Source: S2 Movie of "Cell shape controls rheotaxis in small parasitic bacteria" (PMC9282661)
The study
The authors use optical microscopy and a flow chamber connected to a syringe pump to examine how small parasitic bacteria that glide over surfaces (Mycoplasma species) behave when fluid flow of a controlled speed is applied.

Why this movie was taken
Most of the work uses Mycoplasma pneumoniae strain M129, representative of type 1 clinical isolates. This movie films strain FH, representative of type 2 isolates, in the same type of chamber. Cells are bound to the glass surface in buffer with horse serum; M. pneumoniae experiments were done at 30°C unless otherwise stated. Single panel, phase contrast, no fluorescent marker; cells appear dark on a grey background. The printed clock (read as min:s) runs from 00:00 to 01:28 over 89 frames, about 1 s per frame. Flow at 1.7 mm/s is applied from the right side of the image at 30 s; a blue "Flow ON" label is printed in the last frame. Field 80 µm × 60 µm (800 × 600 pixels, about 0.1 µm per pixel).

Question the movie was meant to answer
How do FH cells move and orient on the glass before and after flow is applied, and does anything change?

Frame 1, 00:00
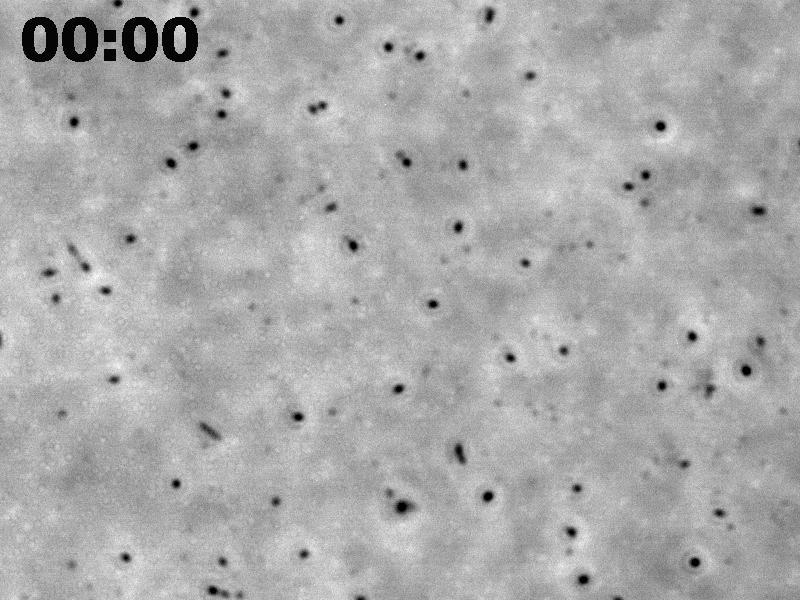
Most of the dark bodies on the glass are probably single *Mycoplasma pneumoniae* FH cells or small clusters, bound before any flow is applied. These bacteria lack a peptidoglycan wall and flagella. From other work, a cell carries an attachment organelle at one pole, where P1 adhesin and P40/P90 form complexes that bind sialylated oligosaccharides, here supplied by serum glycoproteins coating the glass. Repeated binding, pulling and release, probably driven by the organelle's internal machinery, moves the cell organelle-first, so polarity sets its heading. Type 1 and type 2 strains differ in adhesin sequences, which makes FH a test of whether behaviour under flow is shared between lineages.

Flow from the right, due at 30 s, will drag on each body while the adhesins hold. It could detach cells, push them downstream, or swing the trailing body around the anchored pole so that cells face and glide upstream.

For now the cells are scattered, mostly as compact bodies about 1 µm across, with some close pairs. A few are clearly elongated, including one about 3 µm long with a thin link between two thicker parts, perhaps a stretched or dividing cell. Their long axes share no common direction, as expected without flow. The leading poles are not resolved, and one frame cannot show which bodies are gliding or which are loose.

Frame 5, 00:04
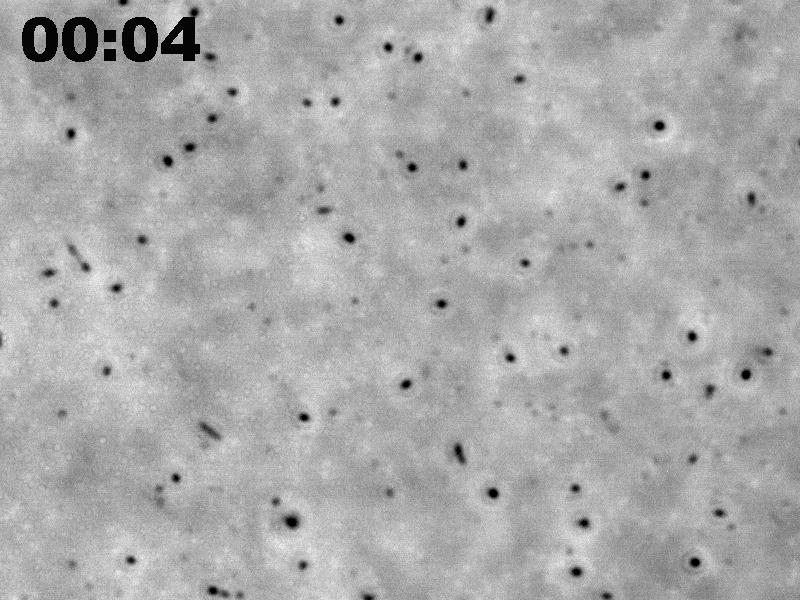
With no flow applied yet, just over half of the FH cells are already gliding, each on its own heading. The gliders move at about 0.1 to 0.35 µm/s, typically 0.2, in small, steady steps, and they split almost evenly between upstream- and downstream-pointing headings. That agrees with 0.21 ± 0.07 µm/s and about 60% gliding reported for FH in other work (PMC8498583). The persistence fits adhesin-driven gliding better than Brownian jitter, and the mixed headings argue against drift. One close pair separates from about 1 to nearly 3 µm, each partner moving away from the other, so these are independently motile cells, perhaps recent siblings.

Other cells stay put, including the elongated ones. They may be bound without productive pulling, pausing, or non-motile; 4 s cannot tell.

The largest body is not firmly bound. It travels about 11 µm, appearing briefly as a pale three-part chain and then compact and dark again, so it is probably a loose cell or small cluster tumbling in the fluid, not gliding.

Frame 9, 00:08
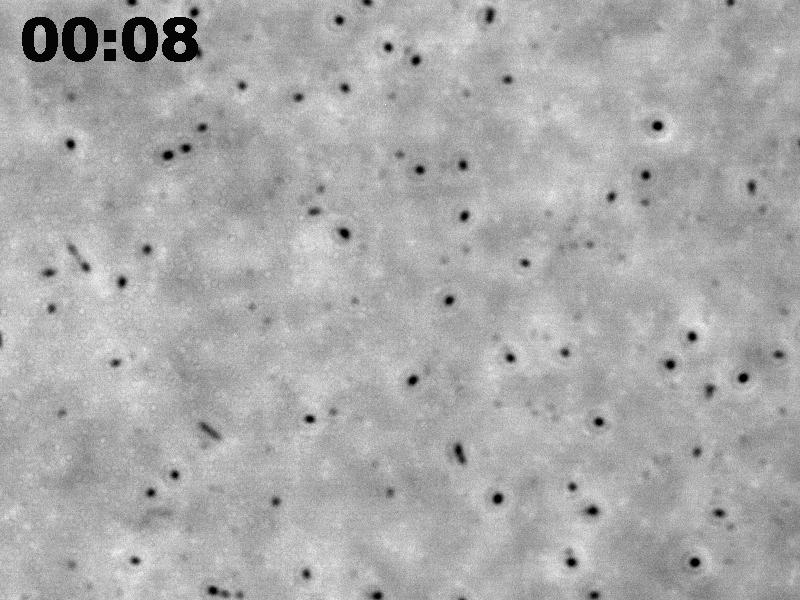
Still without flow, FH cells keep gliding on separate headings, typically near 0.2 µm/s. The separating pair opens further, from nearly 3 to almost 5 µm, but one partner's course bends by about 70° over the 8 s, so cells need not run straight. One cell to the left curves even more, and its slightly oval body turns with its path. That fits a motor pole towing the rest, though the pole itself is unresolved.

The surface population is also gaining members. Two faint, out-of-focus bodies become compact and dark within about a second, then stay in focus, so they probably settled from the fluid and bound the glass. One then creeps about 0.7 µm in 3 s at a steady pace, suggesting that a newly attached cell can glide almost at once.

The large body tumbles, changes outline and fades from focus about 13 µm away, strengthening the reading that it is loose. The elongated cells and several compact ones remain in place, now for 8 s, favouring bound but non-gliding cells over brief pauses.

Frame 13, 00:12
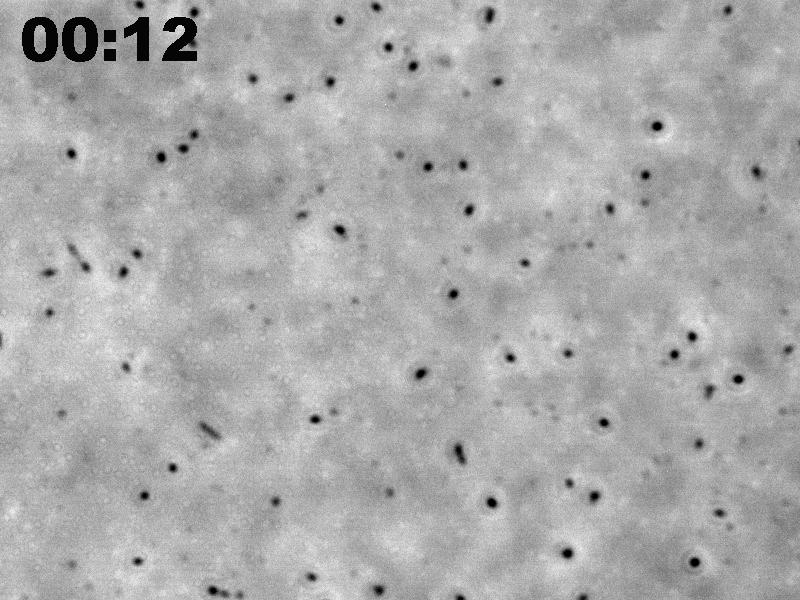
Still in no flow, the gliding FH cells keep moving and none visibly leaves the glass, so adhesin release must be balanced by rebinding that holds each cell while it advances. Most gliders cover about 0.5 to 1.3 µm in 4 s, in fairly even steps, with neighbours heading in different and even opposite directions.

Some cells prove to be circling. Two at left and a dark one at lower centre have each turned clockwise by roughly 190-230° since the start, while one partner of the separating pair has turned about 180° the other way. A motor pole set slightly off the body axis would steer a cell this way; that is a guess, since the poles are unresolved.

Because each cell steers by its own polarity, spacings change without any sign of attraction. Two cells at left approach from about 4 to 2.2 µm on crossing paths, while another moves toward a nearly stationary neighbour whose other neighbour moves away.

The elongated cells and several compact ones remain in place, now for 12 s, further favouring sustained immobility. The loose body has disappeared from focus.

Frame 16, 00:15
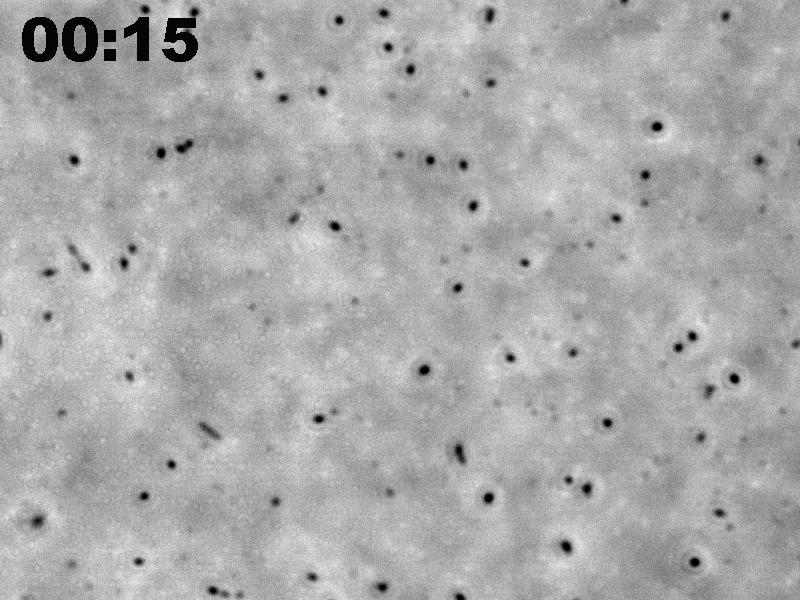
The FH cells are still gliding without flow, and one cell now shows especially clearly how polarity steers it. In the upper right, this oval cell advances about 1.1 µm in 3 s while its heading turns smoothly through roughly 40-50°. Its long axis swings with its path, supporting a motor pole that leads and a body that follows.

Other cells close on neighbours at similar speeds. In the upper left, one moves up to a nearly stationary cell, narrowing their spacing from about 1.8 to 0.9 µm, so the bodies nearly touch. Two more pairs close from about 2.6-2.8 to 1.8-2 µm. With mixed headings, such meetings probably arise by chance; whether contact alters gliding is not yet visible.

A broad, haloed body appears at lower left between 14 and 15 s, too abruptly for gliding, so it probably arrived from the fluid; binding is unproven. The elongated cells remain in place, now for 15 s.

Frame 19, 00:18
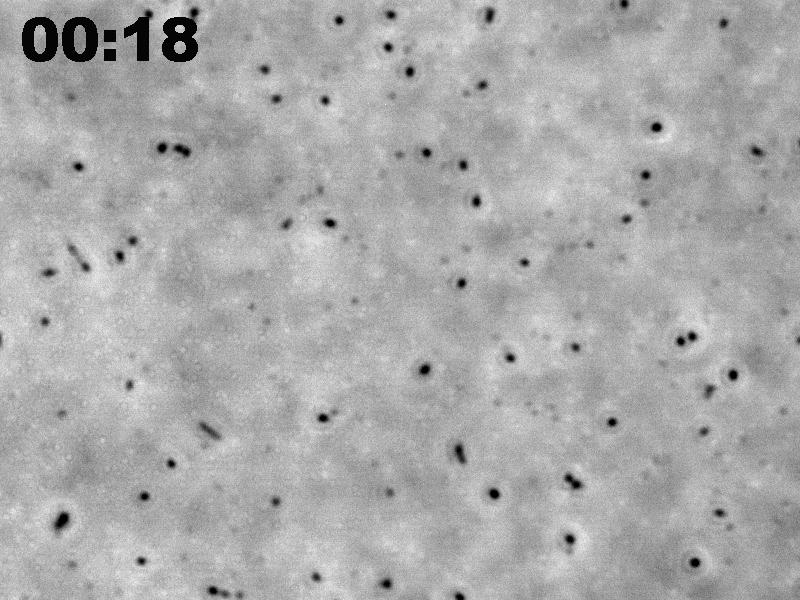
FH cells keep gliding without flow, and meeting a neighbour does not necessarily stop them. The two nearly touching cells in the upper left stay adjacent while the outer one moves about 0.9 µm past its partner, turning the line between them by roughly 60° in even steps over 3 s. The mover's adhesins are probably still cycling on the glass, although a physical link that lets the pair pivot cannot be excluded.

At lower right, another cell glides up to a stationary neighbour, closing from about 2 to 1 µm, so the bodies now appear to touch. Isolated cells continue at typically 0.2 µm/s on mixed headings, so these meetings still look like chance rather than attraction. Curved steering is sustained too: the dark cell at lower centre has now closed a full loop about 1 µm across, and two others have turned nearly 300°, one clockwise and one counterclockwise.

The broad body at lower left shifts about 2.5 µm on an irregular path, changing outline and sharpness each second. It is probably a loose or weakly tethered cell or cluster, not gliding. The elongated cells remain in place, now for 18 s.

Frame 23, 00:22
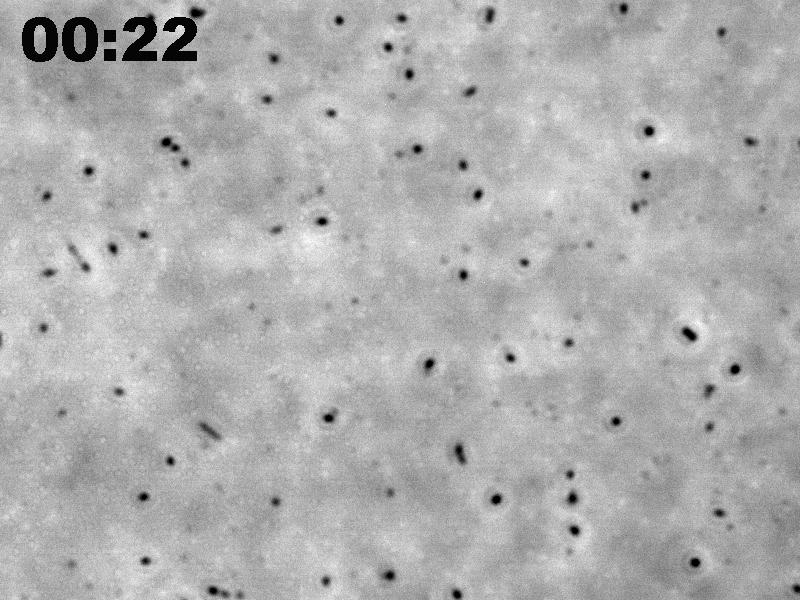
FH cells keep gliding without flow, and those that met are now leaving each other, so contact need not bind them together. In the upper-left group, the outer cell moves on until it sits about 1.8 µm from its former partner, which argues against the lasting physical link considered earlier. The touching pair at lower right opens to over 2 µm, and the two crossing cells at left widen from about 2 to 3.4 µm. Another pair, at right, turns as it closes until its outlines merge, without showing whether the cells stick.

The circling cells keep turning the same way. One oval cell at lower left turns by roughly 70° over 4 s, bringing it to about 330° since the start, and its long axis swings with it, again fitting a leading motor pole. Circling keeps such a cell within a patch 2 to 3 µm wide although it never stops pulling.

Another cell comes into focus at left by 19 s and advances about 1 µm in 3 s, further evidence that newly attached cells glide promptly. The broad body breaks into faint blurs and disappears, so it was loose. The elongated cells stay put.

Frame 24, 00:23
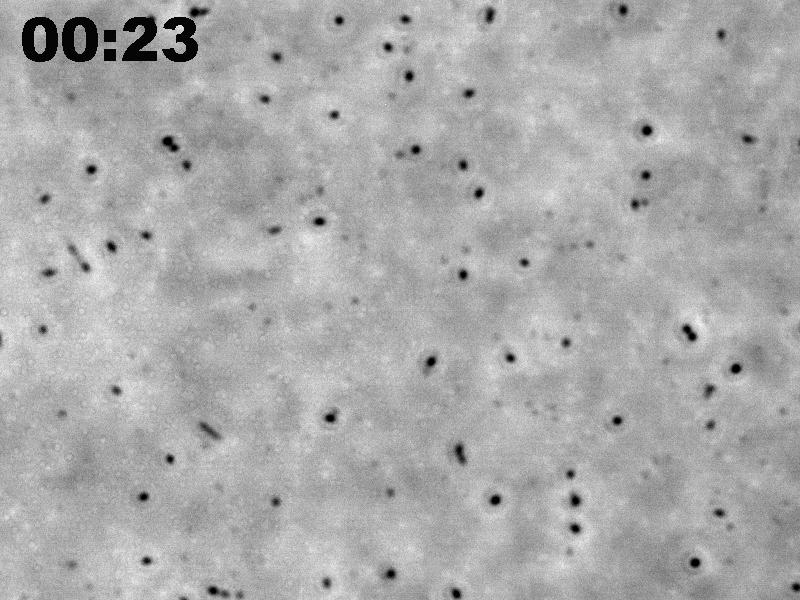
The FH cells show no collective change in this second: without flow, individual cells advance up to about 0.4 µm, typically 0.2, on mixed or looping headings, and the elongated cells stay put.

At right, the pair whose outlines had merged now resolves into two bodies about 0.8 µm apart, so the partners remain distinct cells. Whether they have begun to part or are still in contact is unclear from one step. In the upper-left group, the outer cell keeps its course and widens its gap from about 1.8 to 2.2 µm, further evidence that contact left no lasting link.

One cell near the centre moves about 0.3 µm off a pale, stationary spot that was on the glass from the start. The spot looks like a tail but is a separate faint body, so it says nothing about polarity.

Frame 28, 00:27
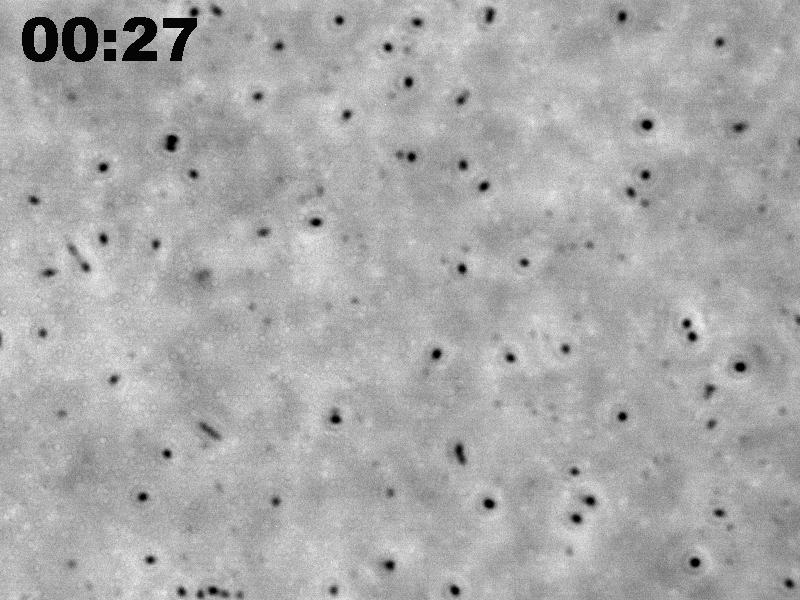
Three seconds before flow is due, the FH cells still steer individually, and one now hints at a front and a back. In the lower-right group, one cell advances about 1.4 µm in 4 s with a tapered extension trailing behind its dark body, so a motor pole may be leading and towing the rest, although the organelle remains unresolved. A cell near the top centre moves about 0.8 µm along its own loop, close beside a faint stationary body that it does not carry along.

The right-hand pair is parting: one cell moves about 0.6 µm while its partner stays put, widening their spacing from about 0.8 to 1.4 µm. The upper-left leaver is now about 3.6 µm away, but the pair it left pivots by roughly 45° while its outlines merge, so adhesion between those two remains possible.

Brief out-of-focus streaks and a faint, blurred body are probably suspended cells; the bound cells do not drift with them. The elongated cells remain in place, now for 27 s.

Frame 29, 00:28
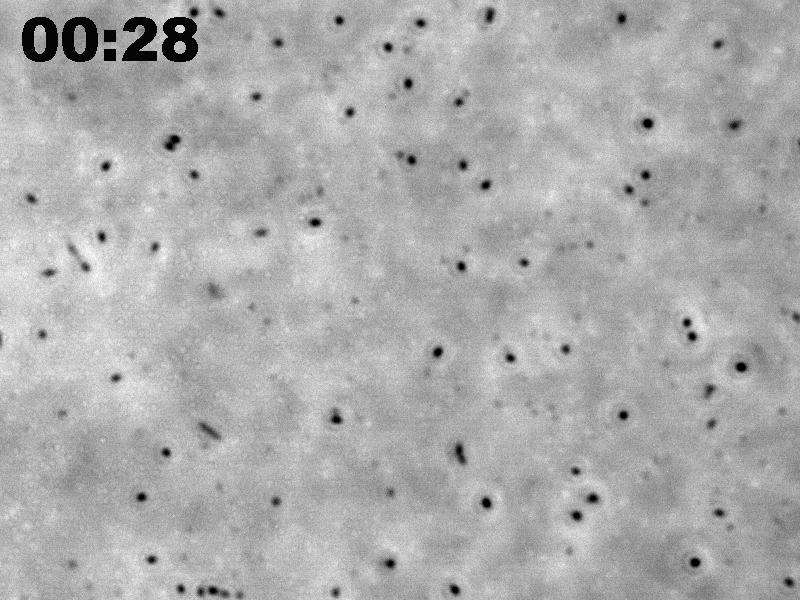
Two seconds before flow is due, the FH cells still glide independently. On the left, one cell moves about 0.3 µm to the right while another moves a similar distance to the left, at the brisk end of the usual pace. The elongated cells stay put, so immobility persists in that subset.

The upper-left pair that had merged outlines now shows a notch between two bodies and pivots by roughly another 25 to 30°. The partners are thus probably distinct cells, one gliding around the other, though a bond between them remains possible. The cell that left them barely advances this second, perhaps a short pause.

The blurred body shifts about 2 µm, faster than gliding, consistent with a suspended cell. The top-centre cell steps about 0.4 µm and leaves the faint body beside it behind, still following its own loop.

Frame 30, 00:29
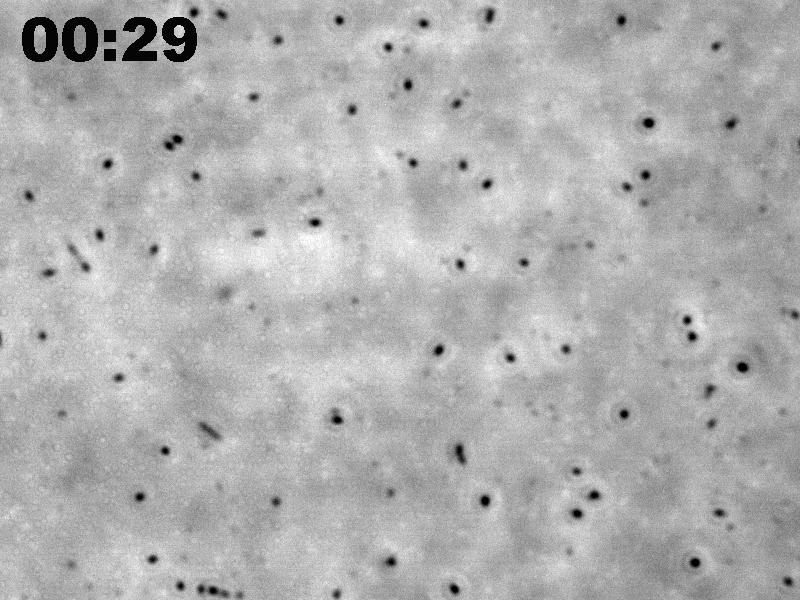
One second before flow is due, FH gliding is unchanged: cells advance up to about 0.4 µm on mixed headings, some toward the coming flow and some away from it. The elongated cells stay put. The blurred suspended body shifts about 1 µm toward the side from which flow will come, so the fluid shows no sign of the applied flow yet.

The upper-left pair that had merged outlines now parts, opening from about 0.8 to 1.1 µm as one cell moves off and the other holds still. These are separate cells, and any adhesion between them was probably weak. The cell that left them earlier advances about 0.3 µm again, so its slow second was at most a brief pause.

Over the whole flow-free period, about a quarter of the gliders have turned through 270° or more, on loops about 1 to 3.5 µm across and in either sense, while others travel up to 9 µm on gently bent paths. Each cell's own curvature, with no shared direction, is therefore the baseline for flow.

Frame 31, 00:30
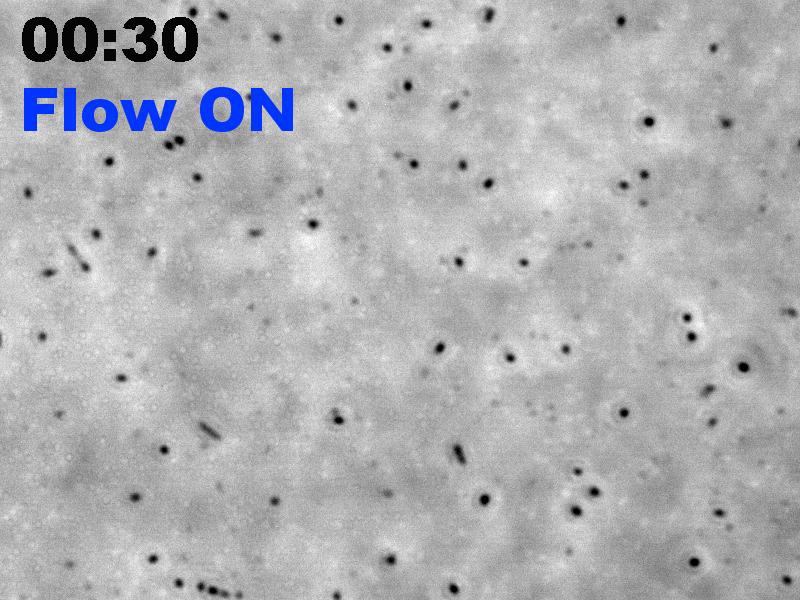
As flow is switched on, the bound FH cells hold to the glass: none visibly detaches and the immobile cells keep their places. Their adhesins therefore resist whatever drag has reached them. A cell body well under 1 µm tall sits in the slow fluid next to the wall, so it should feel much less than 1.7 mm/s.

The first sign of drag is turning. A non-gliding body at right swings from about 60° to about 35° off the flow axis in this second, and the short elongated cell at lower centre tilts by nearly 10°, both after many seconds of holding steady. The other two elongated cells do not rotate.

Gliding cells still show mixed headings. One near the top and another at lower left step about 0.3 µm upstream, while several others step 0.3 to 0.5 µm downstream. Those downstream steps are among the largest, but one second cannot separate a push by flow from gliding already under way. No cell has yet turned its glide upstream.

The blurred suspended body is gone. It was probably swept away, since fluid at the stated speed would cross the field in about 0.05 s, although it could have left focus.

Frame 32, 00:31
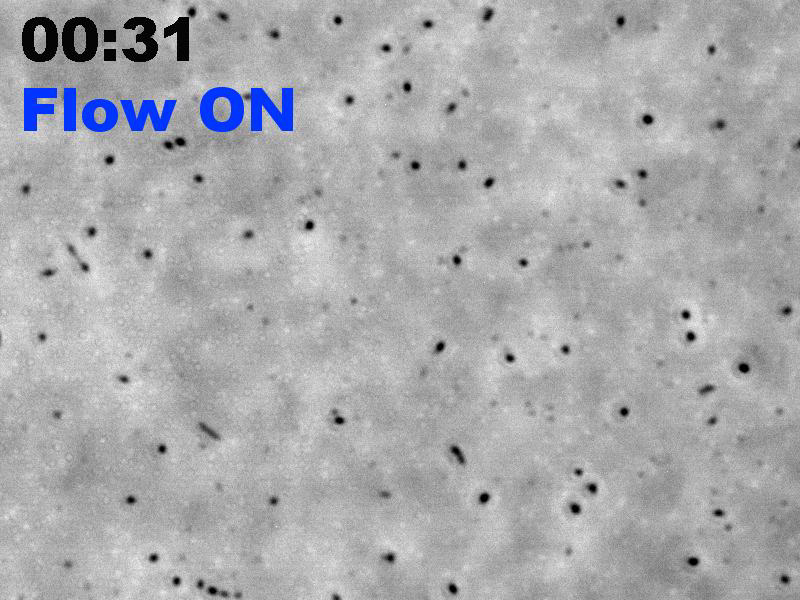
The FH cells stay bound one second into flow, but drag is now probably shifting and turning the less firmly held ones. None visibly detaches. Cells already heading downstream at left and right speed up, stepping about 0.45 to 0.55 µm against roughly 0.3 µm before flow, even after allowing for a slight downstream shift of the whole field. The fluid may be adding to gliding, or the bodies may be swinging around their anchored poles; the unresolved poles leave both possible. Gliding against the flow also persists: one cell at left advances about 0.35 µm upstream.

Orientation gives a clearer hint. The short elongated cell at lower centre tilts by another 10°, its upper end moving downstream while its lower end stays put, as expected if adhesins hold only one end. The body at right also turns further, to about 20° off the flow axis. The other two elongated cells do not rotate, suggesting broader anchorage. This is not yet upstream-directed gliding.

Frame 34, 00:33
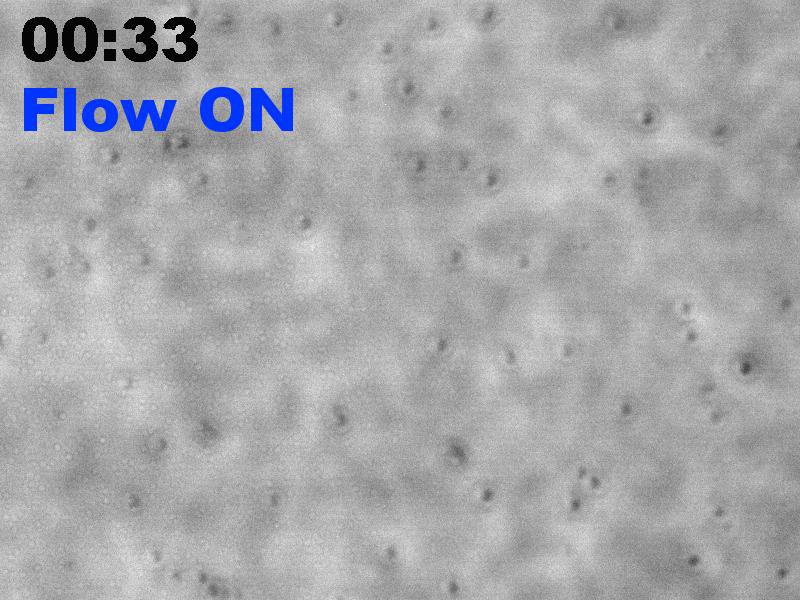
Most FH cells keep their grip on the glass through the first three seconds of flow. Nearly all the larger bodies, including the close pair at upper left, the lower-right group and the short elongated cell, can still be matched to their earlier places. Their adhesin bonds are therefore holding against the drag, with no mass detachment and no wholesale sweep downstream.

The cells lose contrast together and gain faint rings because the glass has left focus, probably as pump pressure bends the chamber; this is not lysis or a shape change. Several faint cells can no longer be seen, and whether they detached is unknowable here. Shifts of 0.2 to 0.4 µm are also unreliable, as are long axes, so the tilting suggested at 31 s cannot be tested yet.

One cell at upper right moves steadily about 1.1 µm, mainly downstream, in 2 s. It could be gliding that way, being dragged, or both. No common upstream heading is visible.

